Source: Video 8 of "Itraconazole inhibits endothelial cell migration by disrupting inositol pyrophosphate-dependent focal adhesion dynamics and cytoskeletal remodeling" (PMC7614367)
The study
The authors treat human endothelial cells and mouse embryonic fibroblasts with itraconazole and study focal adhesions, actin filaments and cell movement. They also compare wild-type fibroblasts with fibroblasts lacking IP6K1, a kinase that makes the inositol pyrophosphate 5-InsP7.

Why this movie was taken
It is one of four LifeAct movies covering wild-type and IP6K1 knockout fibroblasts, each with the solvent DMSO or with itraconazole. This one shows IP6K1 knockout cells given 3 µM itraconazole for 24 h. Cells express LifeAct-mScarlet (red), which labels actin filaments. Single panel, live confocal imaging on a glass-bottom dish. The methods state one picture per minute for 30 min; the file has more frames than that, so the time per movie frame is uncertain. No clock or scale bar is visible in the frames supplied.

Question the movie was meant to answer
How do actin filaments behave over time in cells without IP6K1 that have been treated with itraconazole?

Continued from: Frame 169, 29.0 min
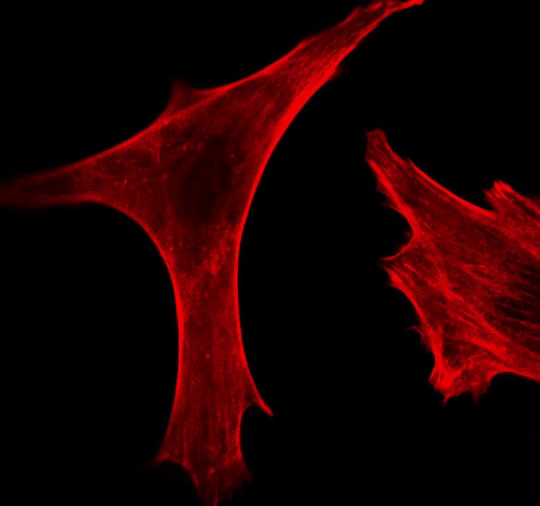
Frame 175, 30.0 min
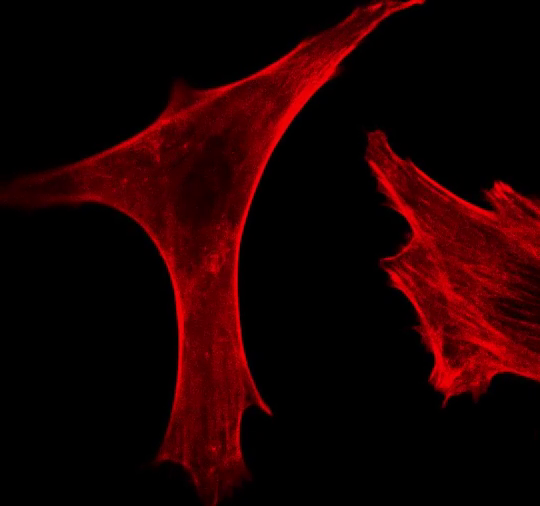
The three-armed fibroblast again shows a compact actin spot near the end of its broad arm, in roughly the region where the earlier focus was lost. The spot appears only at 30.0 min, in the one new image of this interval, so it rests on a single observation. Actin may be reassembling at a favoured site, or a body that had sunk may be back in focus. The second possibility weakens my reading of the earlier loss as disassembly.

Where this arm joins the body, part of the diffuse patch now looks like a small ring or loop, which would fit actin around a vesicle. The faint spot farther down the arm persists, making a passing vesicle less likely. Some spots toward the left arm soften meanwhile, so focus alone explains this mixture poorly.

The neighbour's curved spike is fainter and shorter, so the filopodium is probably being withdrawn or losing its bundle toward the tip. The bay above it deepens very slightly, while the tips and oblique fibres hold. Both cells end the movie with small actin structures still changing inside an anchored framework; whether itraconazole or IP6K1 loss contributes needs the companion movies.

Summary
These fibroblasts hold their shape because contractile actin bundles pull against a few adhesion sites. From 0 to 30 labelled minutes both cells kept this framework, with no broad protrusion or detachment. The margins crept inward: one bay of the neighbour deepened, mostly after about 18 min, and the inward-curved end of the broad arm rose slightly.

The largest slow change was in the neighbour. Its interior LifeAct signal doubled, mainly from 3 to 10 min and again after 16 min, while its rim rose about 30% and the three-armed cell's interior less than 10%. Its oblique fibres kept their course. It also grew one thin filopodium-like spike from about 14.5 to 20.7 min, which shortened at 30.0 min, and its upper tip filled into a blunt lobe by 26.9 min.

Small structures changed faster. In the broad arm a focus was distinct from 11.4 to 14.3 min. Another, near the arm's end, brightened from 20.7 to 22.8 min, declined after 24.8 min and was lost by 29.0 min; a spot reappeared nearby at 30.0 min. A third site flickered near 3, 7 and 13–16 min. The cluster where the arm joins the body brightened by about 30% by 16.6 min and kept regrouping, while the actin band across the broad end faded by about a third after 16 min.

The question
Partly answered. In these two treated knockout cells, actin is not frozen: edge bundles and stress fibres last through the movie, while foci, loops and one spike come and go over minutes. The file holds 30 different images, each shown for six frames, which fits one picture per minute; stillness within a held image says nothing about actin.

The companion movies, one field each, give a first comparison. Outline change per image was about 0.5% of cell area here, against about 1.3% in the knockout with DMSO, 2.1% in wild type with itraconazole and 4.6% in wild type with DMSO, where large focus or brightness changes inflate the figure. These cells are therefore the stillest of the four, but with one field per condition, cropped cells and unknown scales, neither drug nor knockout can be credited. In other work, fibroblasts without IP6K1 showed weaker FAK and paxillin activation and slower migration, yet kept a normal steady-state actin cytoskeleton (PMC4913618). LifeAct cannot show adhesions, tension or subunit exchange within stable bundles.

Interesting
1. Actin foci form between stable stress fibres and recur at or near old sites (about 3, 7 and 13–16 min; 20.7–30.0 min). This could mean favoured assembly sites, such as podosome-like dots or actin around vesicles. Confidence is moderate for local change and low for identity. Fast z-stacks with Arp2/3, cortactin and endosome markers, plus Arp2/3 inhibition, would test it.

2. The cluster where the broad arm joins the body brightens and persists. Actin may surround grouped endosomes or lysosomes: itraconazole blocks NPC1-mediated cholesterol export (PMC6952396), and cells without IP6K1 have defective dynein-driven endosome sorting (PMC5095903). The cluster is clear; the cause is a guess. LysoTracker or filipin staining with DMSO controls would test it.

3. The neighbour's interior signal doubles as its margin draws in, while its edge bundles stay equally sharp. Overall loss or gain of focus is therefore unlikely, but a tilt, thickening, reporter accumulation or true filament build-up all remain. Fibre contrast relative to the interior fell slightly, so the fibres are brighter rather than sharper. Confidence is high for the rise and low for its cause. Z-stacks with a volume marker, phalloidin calibration and traction microscopy could separate these.

